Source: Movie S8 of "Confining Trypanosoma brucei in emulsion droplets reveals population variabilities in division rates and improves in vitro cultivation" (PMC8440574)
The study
The authors enclose single bloodstream-form Trypanosoma brucei brucei (monomorphic strain 427 90-13) in water-in-oil drops of 0.2, 0.5 or 2 nL, incubate them at 37 °C with 5% CO2, and follow survival and division in each drop size.

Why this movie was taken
It is one of nine movies (three drop sizes, each at 0, 24 and 48 h) used to judge survival by cell motion. It most likely shows 2 nL drops after 24 h of incubation; this comes from file order and what is visible, as no label is printed, and the 48 h movie is not fully excluded. Single panel, transmitted light, x10 objective, no stain or fluorescent marker. The circles are drops of culture medium in fluorinated oil, held as a monolayer in a sealed chamber 60 µm deep. Cells were loaded at an average of 0.175 per drop, so most drops started empty. The authors scored a cell as dead if it did not move for 2–3 min. Frame interval, movie duration and scale are not given.

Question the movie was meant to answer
At this time point, which drops contain trypanosomes, how many are in each, and do they move?

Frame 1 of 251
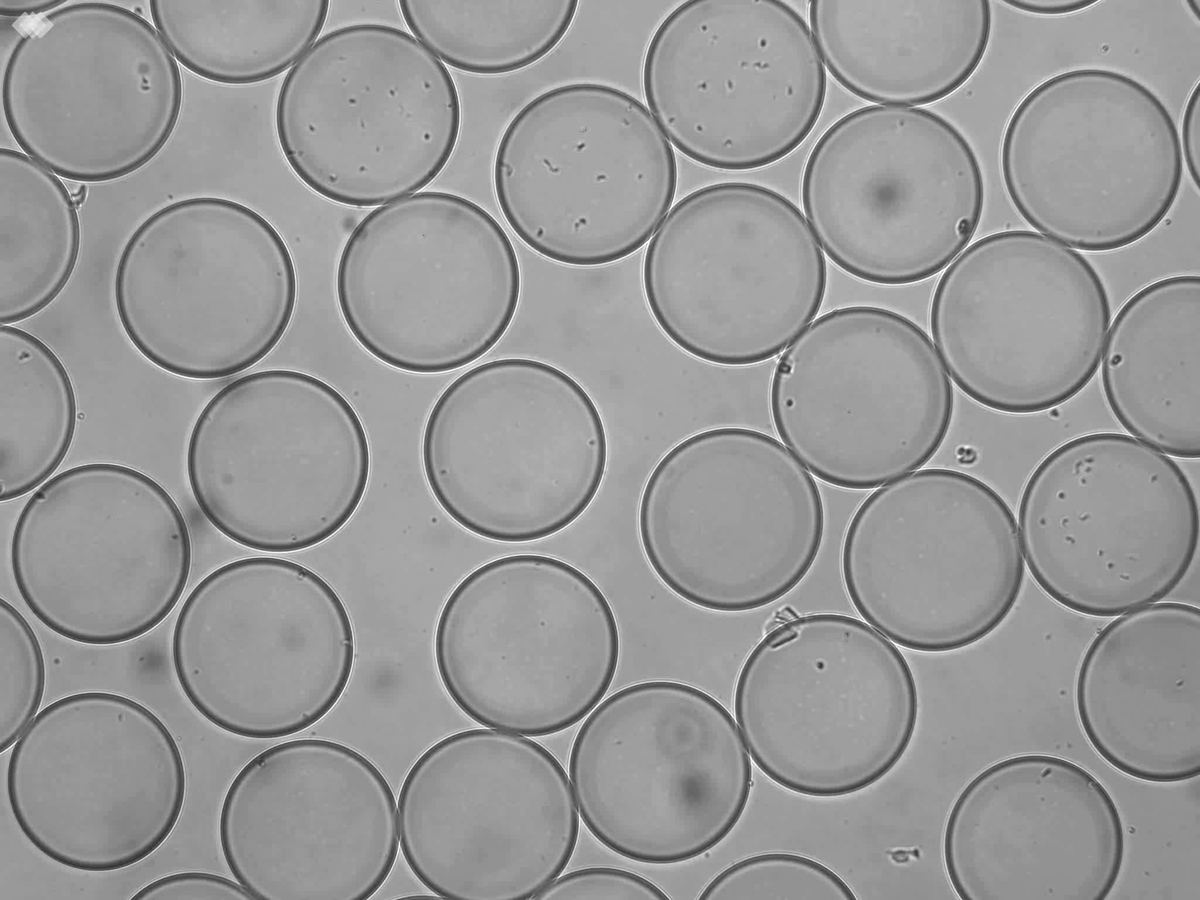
Each closed drop is a tiny culture of bloodstream-form *Trypanosoma brucei*, a slender parasite that swims with a flagellum attached along its body and divides by binary fission. Bloodstream forms are known to live almost entirely on glucose glycolysis, so a sealed founder depends on the medium enclosed with it, while gases can exchange through the fluorinated oil. Continuous flagellar beating needs ATP, which makes movement a useful sign of life. The experiment asks whether an isolated cell survives and multiplies in this confined volume.

Most drops show no clear cell, as expected at 0.175 cells per drop, but four drops hold groups of roughly ten to seventeen small, dark, often curved or elongated bodies. Random loading would almost never put that many cells in one drop, so these are lineages grown inside. Another 2 nL movie of the study supports this: it shows the same drops, recognisable by their neighbours and by fixed debris, with only one or two moving cells in three of these four. With the roughly 6 h doubling time typical in culture, one founder would give about 16 cells in 24 h, but a lineage that then stopped growing would look the same at 48 h. The cells are scattered through their drops rather than gathered in one clump, and some are faint because they lie at other depths. A few other drops contain only one or two dark specks, which could be undivided cells, dead cells or debris. A single frame cannot show motility, so viability is still open.

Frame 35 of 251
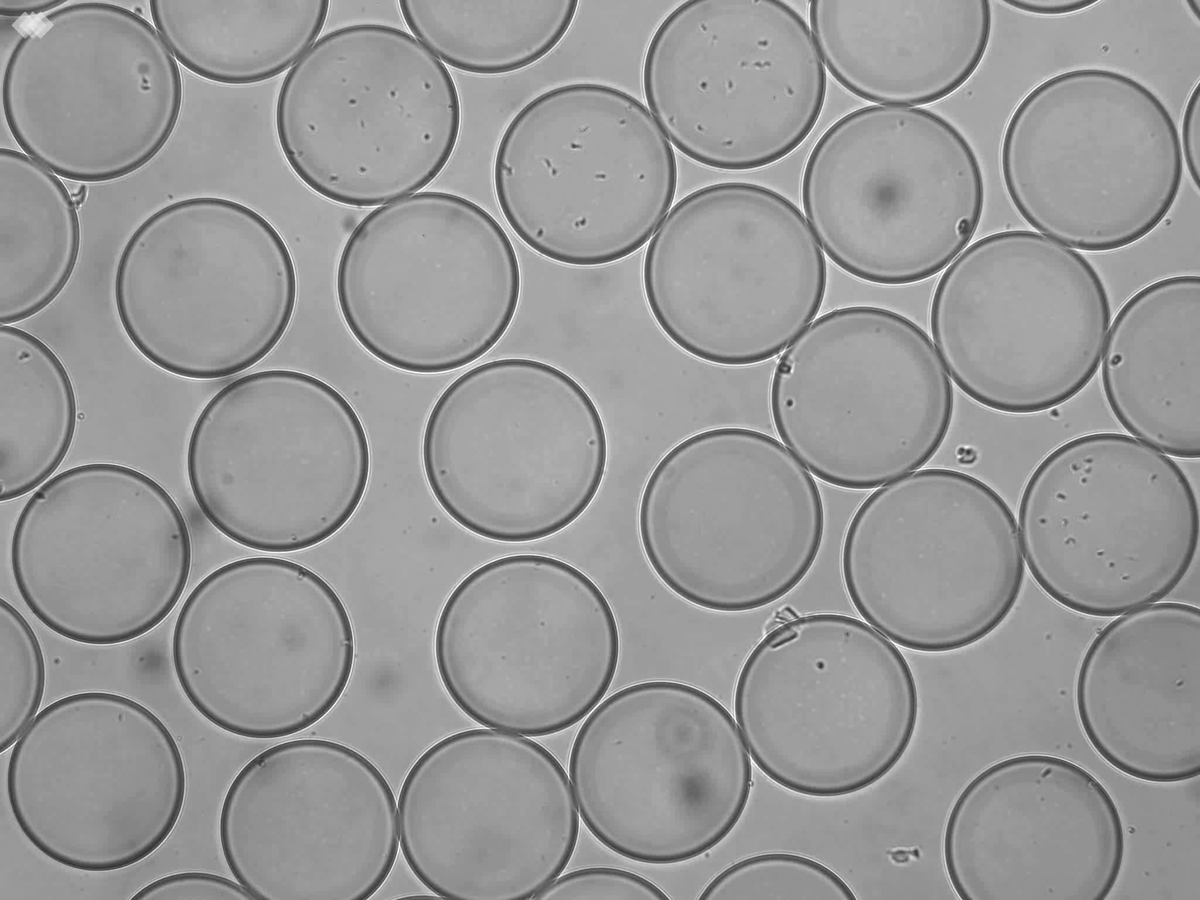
The trypanosomes in the crowded drops are alive: many writhe and turn, but they travel very little. Neighbours in the same drop change differently. In the drop with the clearest cells, one body goes from compact to elongated, a two-lobed body low in the drop bends and reorients, and others barely shift. Drift of the medium would carry them together, so the flagella are probably driving this by bending and rotating each body. In other work, fewer than a third of bloodstream forms swim persistently in ordinary culture medium; random reversals of the beat and the lack of obstacles to push against make the rest tumble (PMC3499580). Contact with the drop's boundary or low energy could also hold cells in place; these frames cannot separate the causes.

The groups are not equally active. Three of them writhe strongly, but in the fourth, which has several faint, out-of-focus bodies, most members are nearly still and only a few bend. Shared imaging cannot explain that, because all four drops are recorded together, so this lineage is probably weaker. The isolated specks in the sparse drops stay put, which favours debris or dead cells, though this interval may be shorter than the authors' 2–3 min test. No division is evident.

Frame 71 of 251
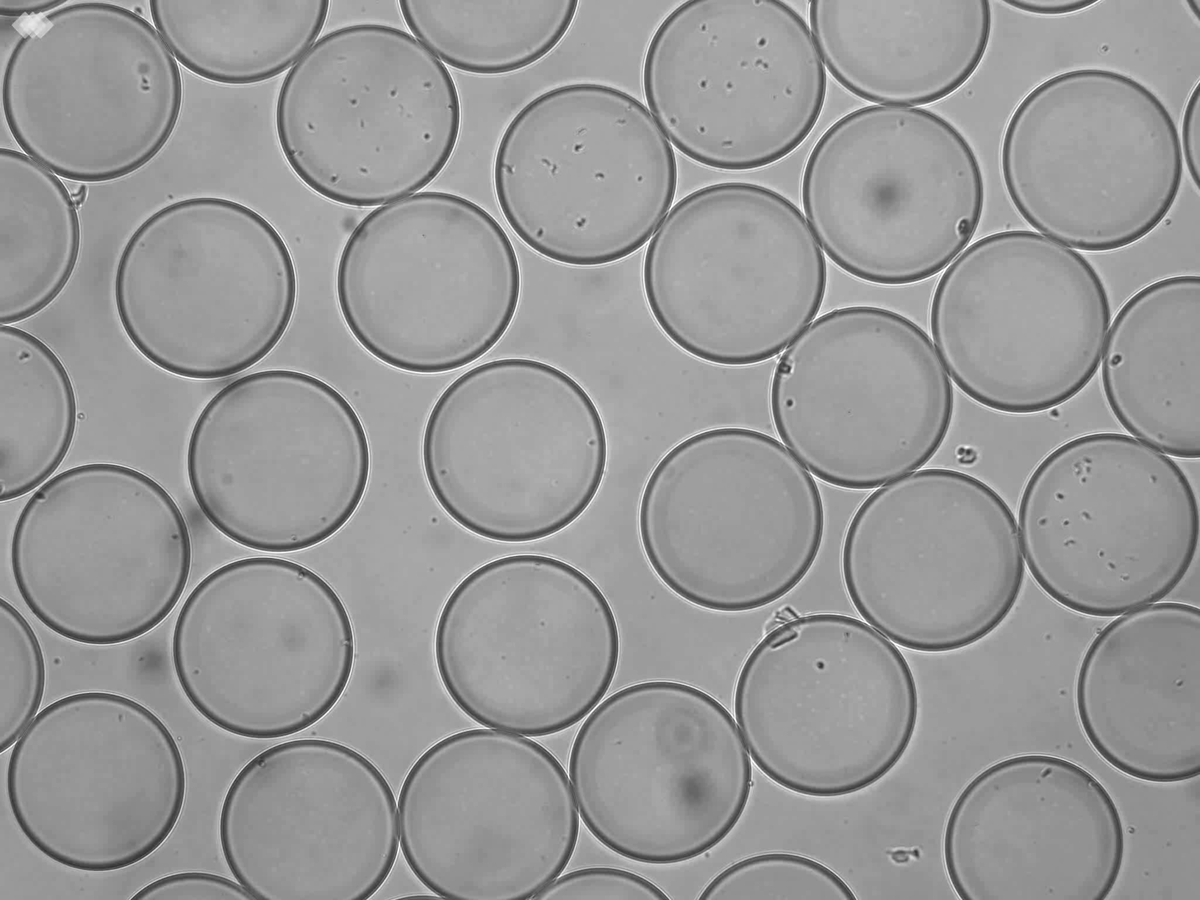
The trypanosomes keep moving on the spot, so the living cells are still spending ATP on flagellar beating without crossing their drops. In the crowded drop with the clearest change, individual bodies bend, turn and switch between compact and elongated outlines, each independently of its neighbours, yet the cells largely hold their arrangement. This again argues against flow of the medium.

That weak travel raises a question about these lineages: their members are widely spread, so daughters must have dispersed earlier. In another recording of the same drops the members sit in different places, so they do redistribute over hours. A motionless twin body in a sparse drop has also changed place between the two recordings, so handling or settling can move cells as well as swimming. The cells may since have settled against a drop surface or run low on energy, but nothing here tests either idea.

No cell visibly splits, and the groups keep about the same numbers. The two-lobed bodies could be cells late in cytokinesis, but at about 14–24 µm overall they are no longer than one slender trypanosome, so a single bent cell fits as well. The isolated specks remain fixed in shape and position, which further favours debris or dead cells.

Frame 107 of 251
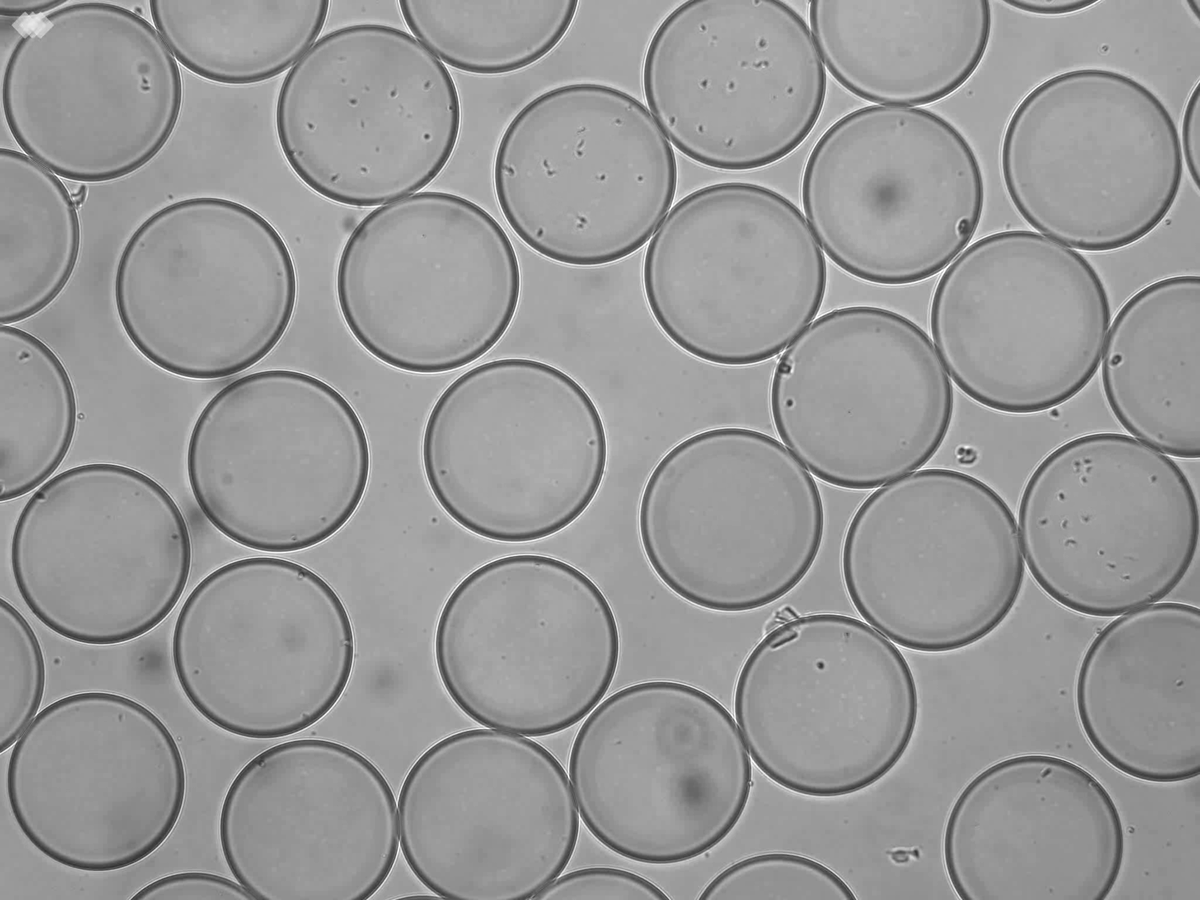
The trypanosomes in the crowded drops are still beating, with no sign that activity is fading. In the clearest group, a compact body above the middle of the drop stretches into a curved, two-lobed shape nearly twice as long, up to about 19 µm, without moving away. A cell that had been seen end-on or curled has probably tilted and straightened into view; two overlapping cells coming apart is the alternative. Others bend and re-angle, then change again without settling on a direction. Such back-and-forth changes of posture fit active flagellar waves that produce little net propulsion.

The two-lobed body low in that drop shifts its outline repeatedly but never separates. In bloodstream *T. brucei*, the division furrow advances toward the posterior, and daughters can remain joined at or near their posterior ends before abscission (PMC4159584). This body could be at that stage, but its whole span, about 16–22 µm, also suits one cell folded on itself, so division cannot be read from it.

The compact body near the edge of the same drop remains unchanged, as do the isolated specks elsewhere, so the evidence for life still comes from the groups.

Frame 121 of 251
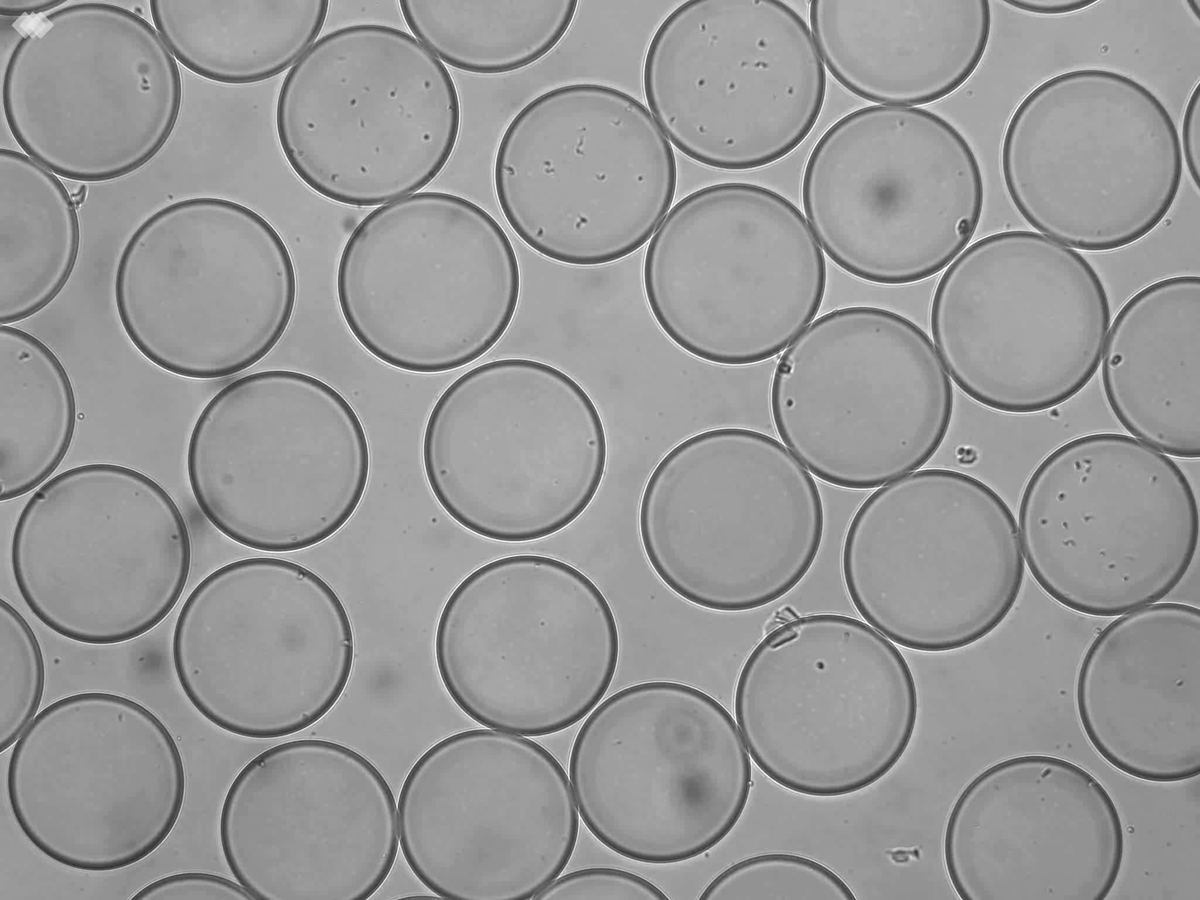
The trypanosomes in the crowded drops continue low-displacement beating, although the picture here refreshes only once or twice, so this stretch shows little more than one new pose per cell. In the clearest group, cells in the upper and middle part of the drop bend and re-angle slightly, while the two-lobed body low in that drop stays whole. The groups neither disperse nor visibly gain members, so this adds evidence of life but none of division.

The sparse drops do not change: the compact body inside one of them and the object at its rim hold their shape and position. The rim object is probably debris, but the compact body is probably a dead lineage. In other recordings of the same drops, this drop holds a moving cell, and so do two further drops that have no moving cell here. Death is not reversible, so those recordings most likely came first. The four groups are therefore only the lineages that survived, out of at least seven founded in this field, and the failures would be missed by counting occupied drops at this time alone.

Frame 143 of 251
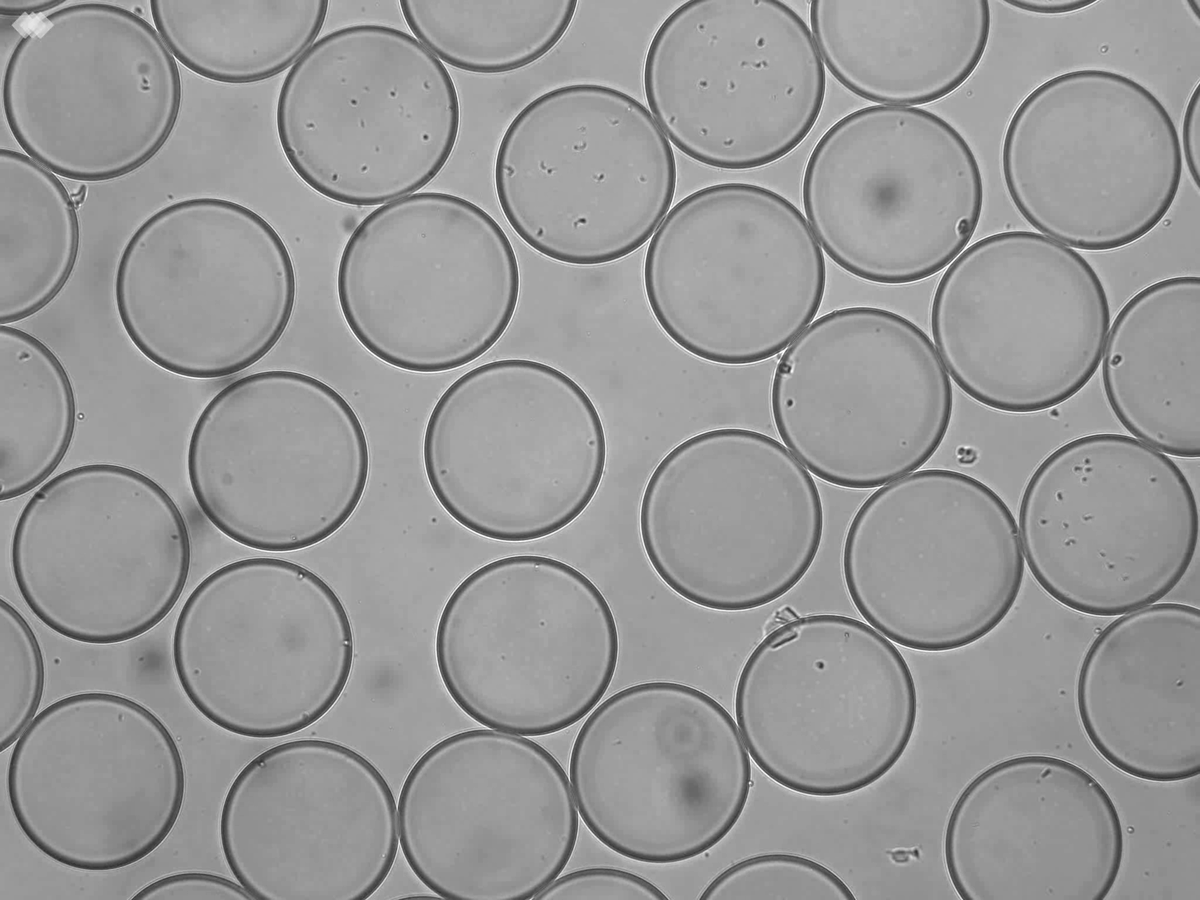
The trypanosomes are still beating in place, so the living cells continue to meet the ATP cost of their flagella. In the clearest group, several bodies in the upper half of the drop bend and re-angle, and some that looked long and curved now look shorter, probably because they rotated or flexed. The two-lobed body low in that drop shifts slightly but stays whole. No group visibly gains or loses members.

The compact body near the edge of that drop still does not respond. A similar body lies at nearly the same place in other recordings of this drop, including the one that shows no group yet, so it is probably debris or a cell that died early rather than a member of the lineage that has just stopped.

The drop boundaries also hold the parasites in: the empty drops that touch crowded ones remain without visible cells, and no cell crosses between drops. This supports treating each group as a closed lineage, since migration from neighbours is not filling the drops, at least over this interval.

In the sparse drops, the compact body and the rim object again stay fixed, so no sign of life appears there.

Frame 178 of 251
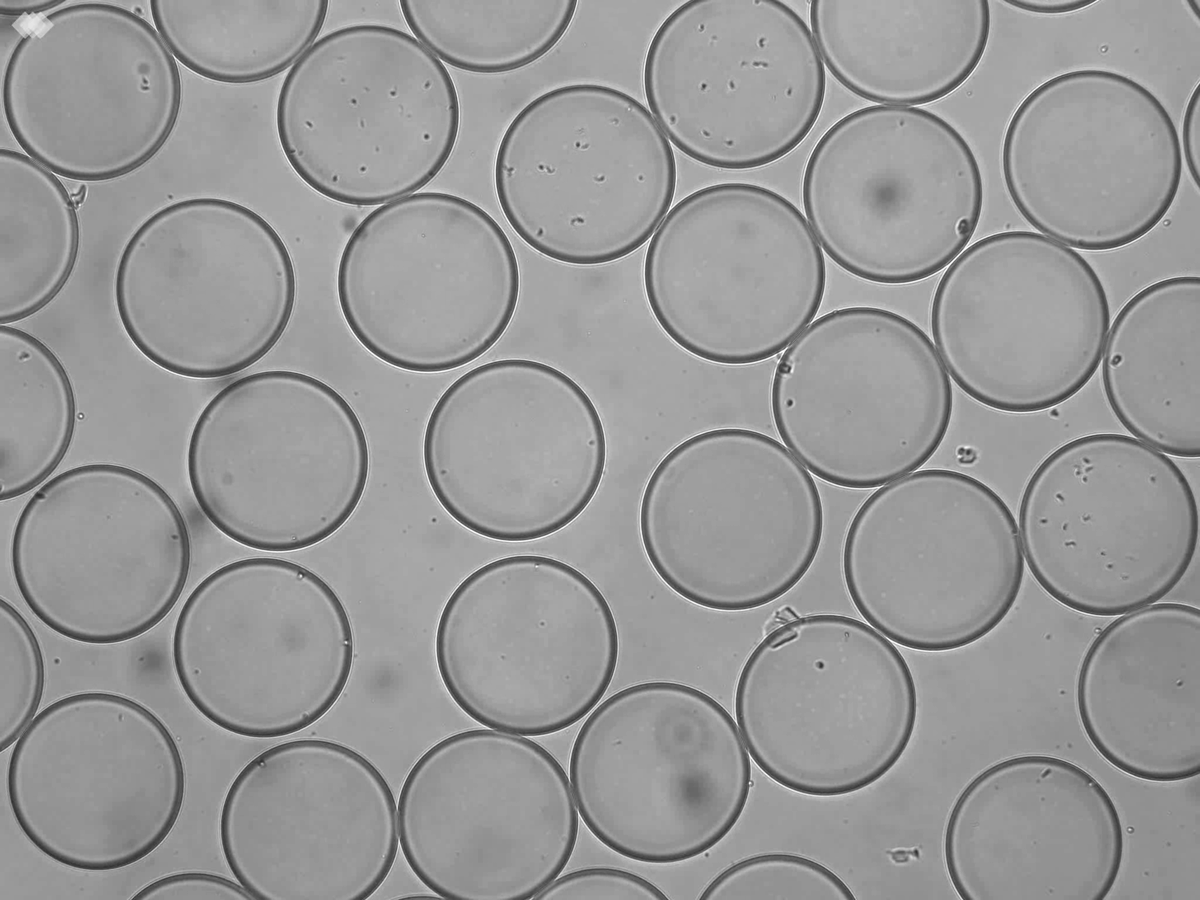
The trypanosomes keep beating in place. In the clearest group, the bodies near the upper middle bend and re-angle, and the low two-lobed body opens into an arch but does not part. The groups keep their layout and approximate numbers, so there is still no sign of division or of fading activity.

The cells are not all held at one depth. In the same group, a small body above the middle, already faint, loses about half its contrast early in this stretch while its neighbours stay dark, so it has probably tilted or moved out of the focal plane. The lasting faintness of other bodies also suggests cells spread through the 60 µm depth, and some may be missed altogether.

In 2 nL, ten to seventeen cells equal roughly 5–8.5 million per mL, above the 3 million per mL that other work already treats as a high-density bloodstream culture (PMC3659828). Depleted glucose or accumulated waste could therefore be slowing the cells, but motility alone cannot show this. The isolated specks remain unchanged.

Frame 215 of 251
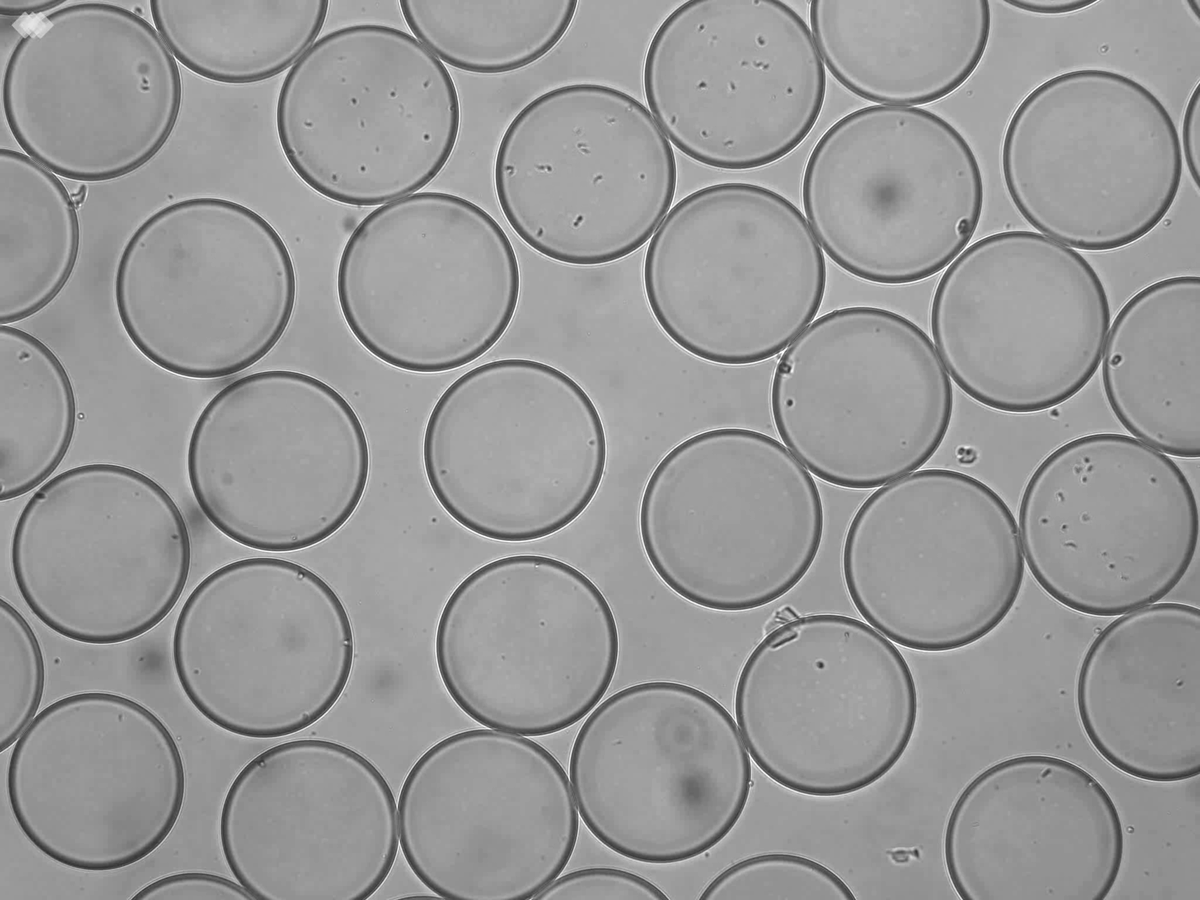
The trypanosomes in the crowded drops keep beating without travelling far. In the group next to several sparse drops, nearly every member changes outline or angle, most strongly in the loose upper cluster, while a few compact ones change only a little. The specks in the neighbouring sparse drops keep their shape and position over the same moments, so vibration or a focus shift is unlikely to explain it. Small flexing driven by the flagella remains the better reading.

No body splits and no group visibly grows. This says little about whether the lineages have stopped dividing: with a cell cycle of about 6 h, a short recording would catch few divisions even in a growing group.

The bodies also support the presumed volume. A 2 nL drop flattened to 60 µm is about 0.2 mm across, which makes most of them roughly 10–20 µm long, plausible for curled or tilted trypanosomes; smaller drops would make them too short.

